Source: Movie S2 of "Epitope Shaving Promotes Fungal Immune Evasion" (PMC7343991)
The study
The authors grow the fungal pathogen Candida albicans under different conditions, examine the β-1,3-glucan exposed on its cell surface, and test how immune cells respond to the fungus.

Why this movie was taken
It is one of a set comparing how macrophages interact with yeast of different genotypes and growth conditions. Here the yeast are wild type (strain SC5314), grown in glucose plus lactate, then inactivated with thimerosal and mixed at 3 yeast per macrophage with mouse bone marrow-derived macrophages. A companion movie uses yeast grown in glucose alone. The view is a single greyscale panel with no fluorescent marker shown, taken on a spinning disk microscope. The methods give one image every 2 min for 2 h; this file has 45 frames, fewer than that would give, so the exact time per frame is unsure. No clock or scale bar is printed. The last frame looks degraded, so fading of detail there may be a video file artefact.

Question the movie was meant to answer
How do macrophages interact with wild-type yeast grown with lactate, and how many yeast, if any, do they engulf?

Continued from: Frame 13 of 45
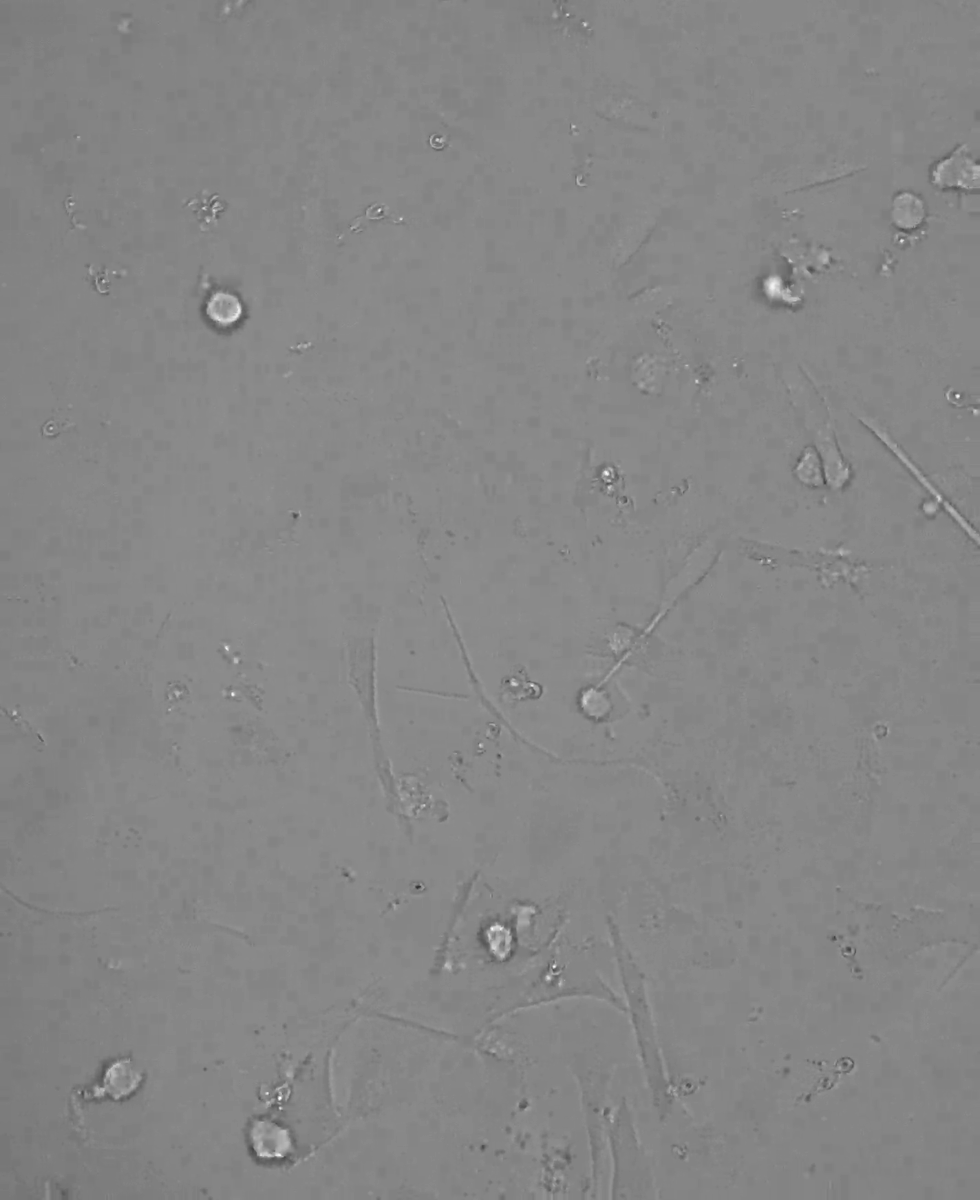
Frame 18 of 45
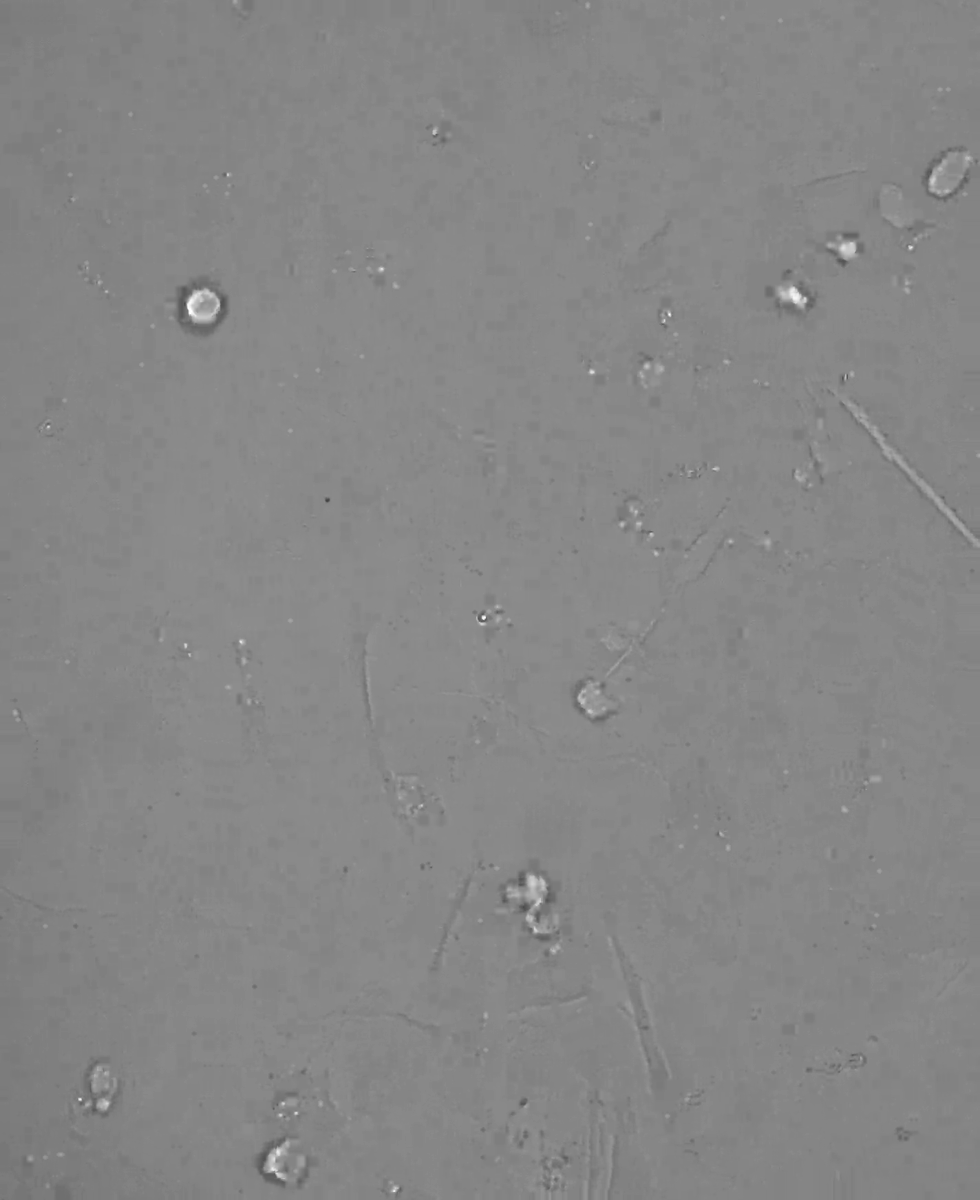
The macrophages keep contracting and crawling, and the best evidence for capture remains lasting contact rather than engulfment. The far lower-left macrophage draws into a compact oval, and its bound mother yeast ends up as a bright round body within the lower end of its outline while the buds still trail outside. The cell may have begun to wrap the mother yeast, with the attached buds preventing closure, but overlap would look the same.

In the crowded group, two rounded cells become one multilobed mass that creeps toward the centre, consistent with cortical blebbing or crawling over each other. A row of small bodies trails behind it for two frames and is then left behind, so the chain that disappeared there may have been hidden under the cell rather than eaten. The yeast clump nearby still shows refractile bodies just outside the lower cell and ends closer to it.

At upper right, the ragged sheet fades and a small compact body then appears near it, probably the same cell contracted again, while its yeast-bordered neighbour elongates. The yeast cluster left of the central ball-shaped macrophage moves about four yeast lengths, although a cluster far to the left hardly shifts. It starts beside the curved process that disappears at the same time, so a thin process could have pulled it, though local drift is possible and faint detail is fading everywhere.

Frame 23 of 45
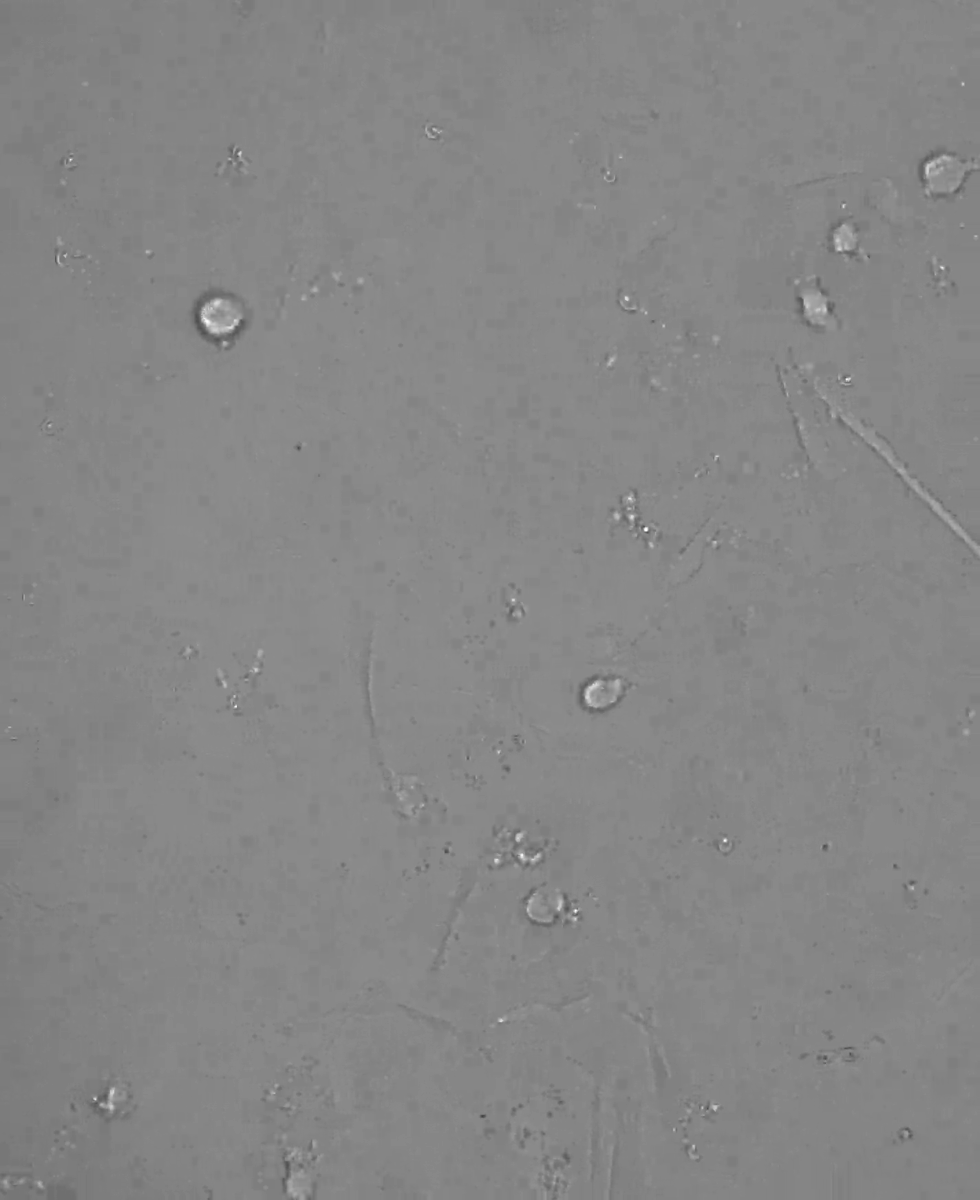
The macrophages are changing partners and shape faster than they visibly take up yeast. In the crowded group, the multilobed mass separates. One part draws away, contracts into a bright ball and then breaks into a ring of rounded lobes, probably blebs thrown out by cortical contraction, though yeast over a thin cell could look similar. The other part rounds into a smooth ball, and the small yeast group that met its underside at the start of the interval stays at its edge as it moves. That is a persistent contact, but the yeast remain outside its outline.

The far lower-left macrophage loses its oval shape and turns ragged, while the bright mother yeast and a trailing bud stay distinct at its lower edge. This strengthens the attachment, and the yeast being as clear as before argues against its having been fully internalised.

The central ball-shaped macrophage loses visible connection to its long thread and becomes oval, consistent with adhesion release, although the thread may simply have become too faint. Free yeast clusters that had faded return in the last two frames as detail recovers across the field, so much of their earlier disappearance was not engulfment.

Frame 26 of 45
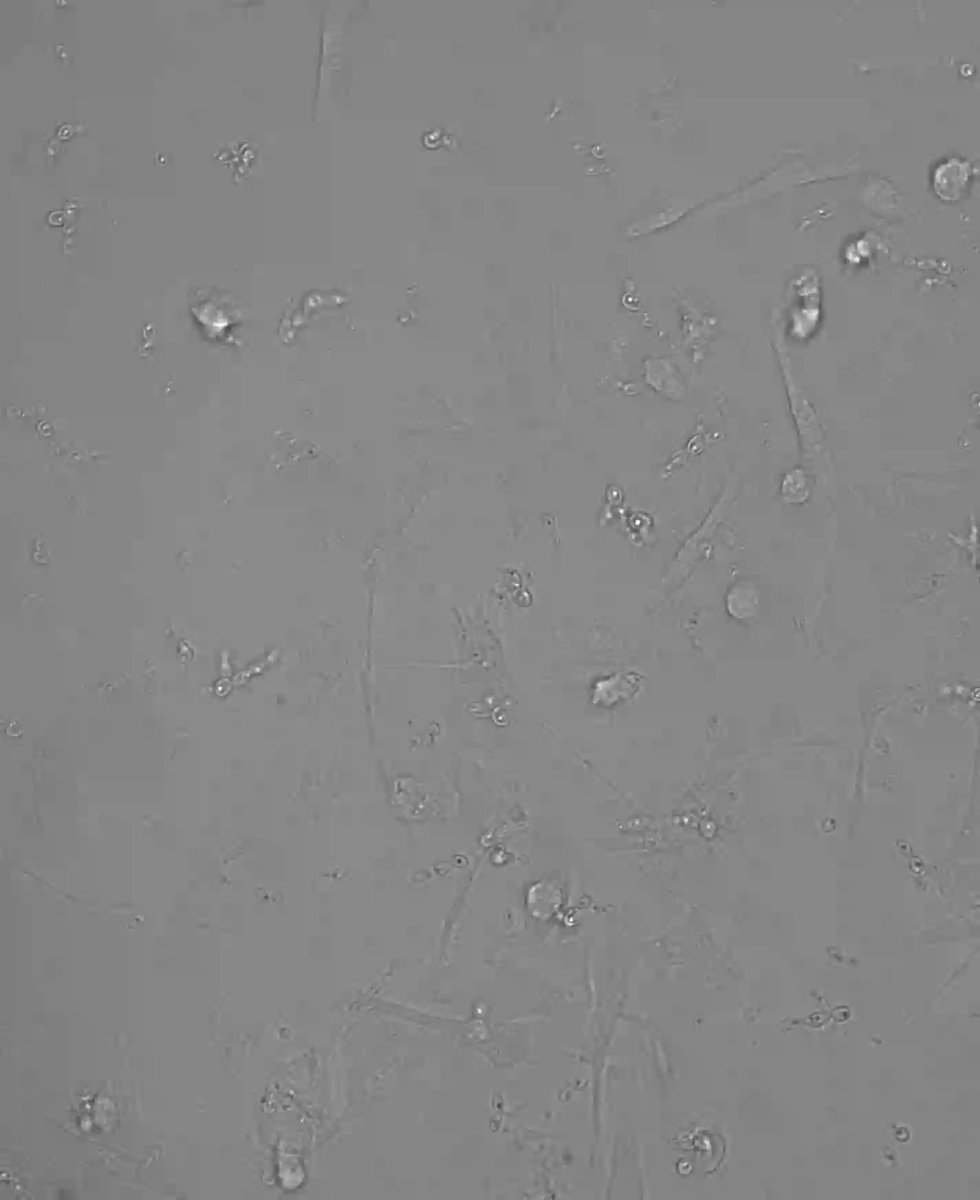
The macrophages keep contracting, and much of the yeast is still plainly outside them. Image detail returns across the whole field in the last frame, so the flat cells, free clusters and chains that suddenly appear have not just arrived. The yeast group beside the smooth ball in the crowded group stays at its edge throughout, and one refractile outline now sits right against the margin. This strengthens the case for binding, but not for a closed phagosome.

Just above, the lobed macrophage loses its bright lobes within one frame and leaves one yeast-sized refractile body where it sat. The cell has probably flattened. Since this is the macrophage that earlier carried a yeast chain, the body could be a yeast it brought along, inside or on its surface, or a condensed part of the cell. Other distinct yeast lie along the thin spindle beside it.

The left-hand and central round macrophages shrink into ragged, lobed bodies, probably through cortical contraction and ruffling, though stress is possible. At upper right, one compact cell lengthens and shows internal partitions, which could be folds, vacuoles or swallowed yeast. The long straight process beside it vanishes in the same frame that detail returns, so its retraction may have happened earlier, unseen.

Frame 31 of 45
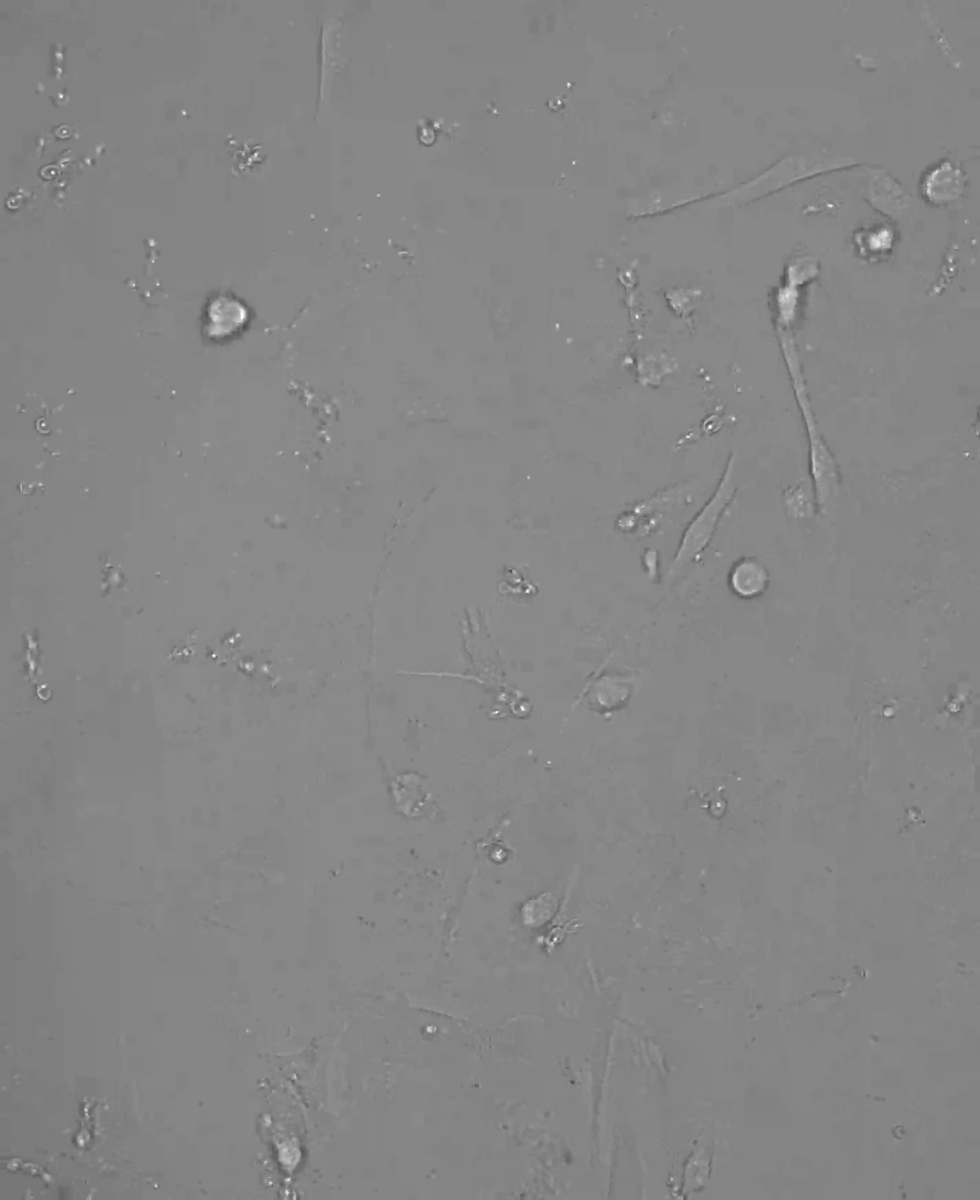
The macrophages now give the best capture candidate so far, beside the short spindle-shaped cell right of centre. A yeast cluster there first gains a ragged, bright margin, probably ruffling membrane, then lies at one end of a faint cell that quickly fans out and tapers. The yeast keep their refractile outlines and stay with this cell for several frames, so it has probably bound them and spread again, perhaps with some inside. A flat cell passing over or under them could look similar.

In the crowded group, the smooth ball flattens into an oval while its yeast stay at the edge, so that binding survives a shape change but remains external.

The left-hand and central macrophages both round up smoothly; the left one then becomes angular and the central one flattens, so their earlier ragged collapse was reversible, arguing against terminal stress. At upper right, the partitioned cell keeps bending into shifting lobes, which favours folds over the swallowed yeast I suggested. Many yeast remain free.

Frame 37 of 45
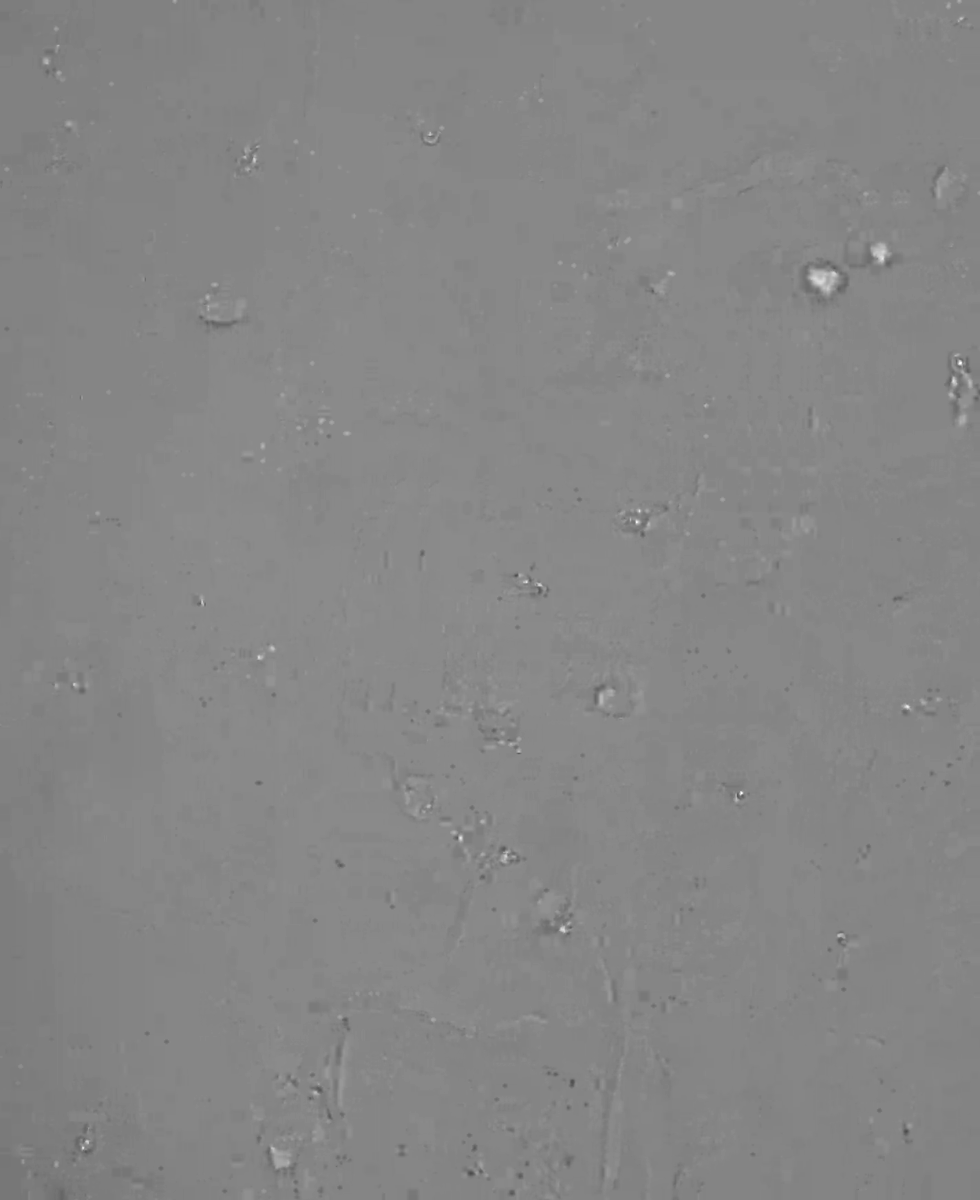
The rounded macrophages keep contracting and reshaping, while yeast contacts persist without a demonstrable engulfment. At upper right, the long, bending cell repeatedly changes its lobes, then gathers into one compact mass. Its neighbour also tightens, loosens and shrinks again, as cyclic cortical contraction and blebbing would do. No yeast can be seen entering either cell.

The candidate beside the short spindle weakens. Its fan of cell draws back and leaves one budded yeast plainly outside, with another refractile body at the retreating tip. The cluster then sits in place with only a thin pale margin on one side, so a contracted macrophage may still hold part of it, but full uptake is unlikely. The yeast at the crowded group also outlast the fading of their cell, consistent with surface binding.

A ragged ring of refractile bodies appears left of the thin spindle above that group, shifts toward the spindle over about five frames and then breaks up. It could be a drifting yeast cluster or another blebbing macrophage. The left macrophage flattens and pales over three or four frames, perhaps re-spreading, but fine detail is lost at the same time, so vanished spindles and free yeast do not show detachment or uptake.

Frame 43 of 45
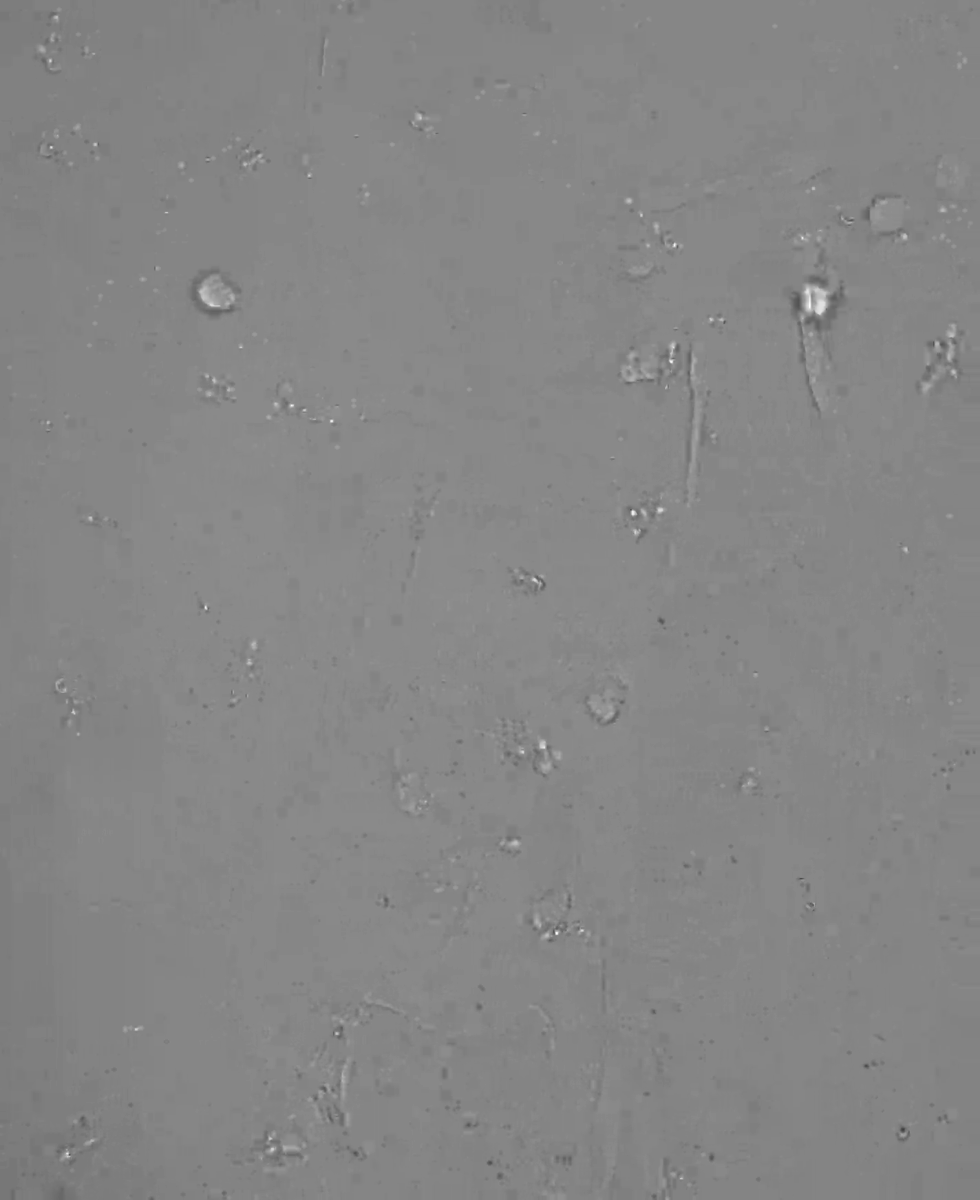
The macrophages keep contracting and moving over one another, and a yeast chain lies at a macrophage's edge without visible engulfment. At upper right, one compact cell lengthens and then fades beside a spindle. Its neighbour rounds up, puts out a short tail, turns ragged as it moves toward the spindle, and quickly tightens into a bright, two-lobed body at the spindle's upper end. Cortical contraction and blebbing-driven crawling probably explain this; no yeast visibly enters.

Beside the other long spindle, a pale macrophage becomes granular and lobed with a yeast chain at its edge. The chain becomes clear only when detail returns, and yeast lay near there earlier, so the contact may not be new. The yeast keep their outlines, so they may be bound, but an overlapping cell could look the same. The cluster at that spindle's lower end persists and loses its pale margin, further weakening that capture candidate.

The left macrophage rounds again, so its flattening was reversible. Yeast still border the cell in the crowded group, supporting durable surface binding. Detail returns across the field partway through, and the spindles and free yeast that reappear argue against wholesale retraction or uptake.

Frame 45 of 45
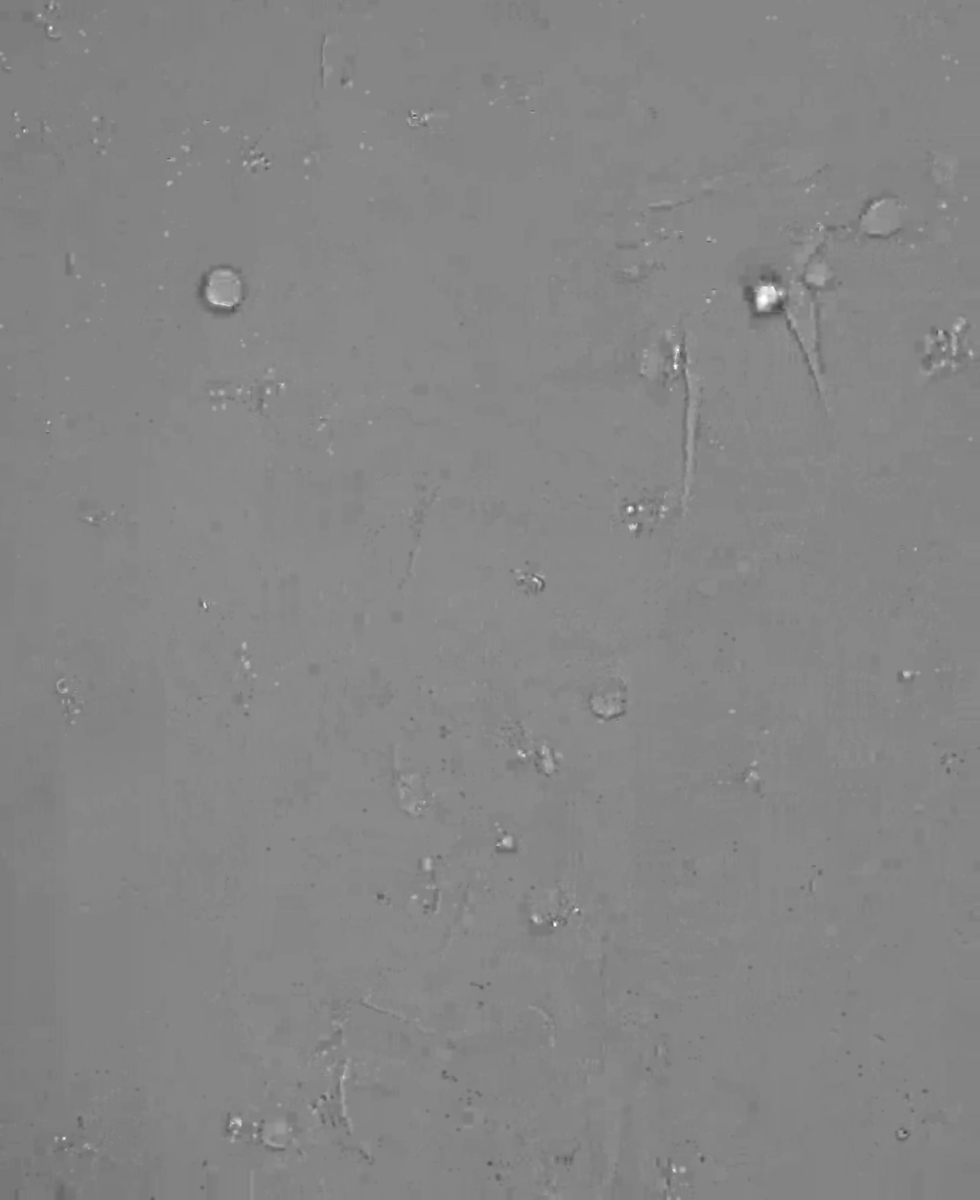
The macrophages stay motile to the end, and no yeast is clearly engulfed. At upper right, the bright two-lobed cell leaves the spindle's upper end, stretching into a ragged, elongated body beside it and then contracting into a ball. This stretch-and-round cycle fits actomyosin-driven crawling. The cell left behind shows a tapered body with fine processes and a pale round bump, perhaps its nucleus or a small overlying cell, so the bright cell was a separate neighbour.

The lobed macrophage by the long spindle becomes smooth and pale, while its yeast chain stays distinct between it and the spindle, favouring external contact with either cell. Yeast also remain at the edge of the crowded-group macrophage, still the most durable binding.

Many yeast are still free, so I can count no confirmed uptake. That would fit poor recognition through lactate-induced glucan masking, but internal yeast could be missed, and this movie alone cannot show lactate is the cause.

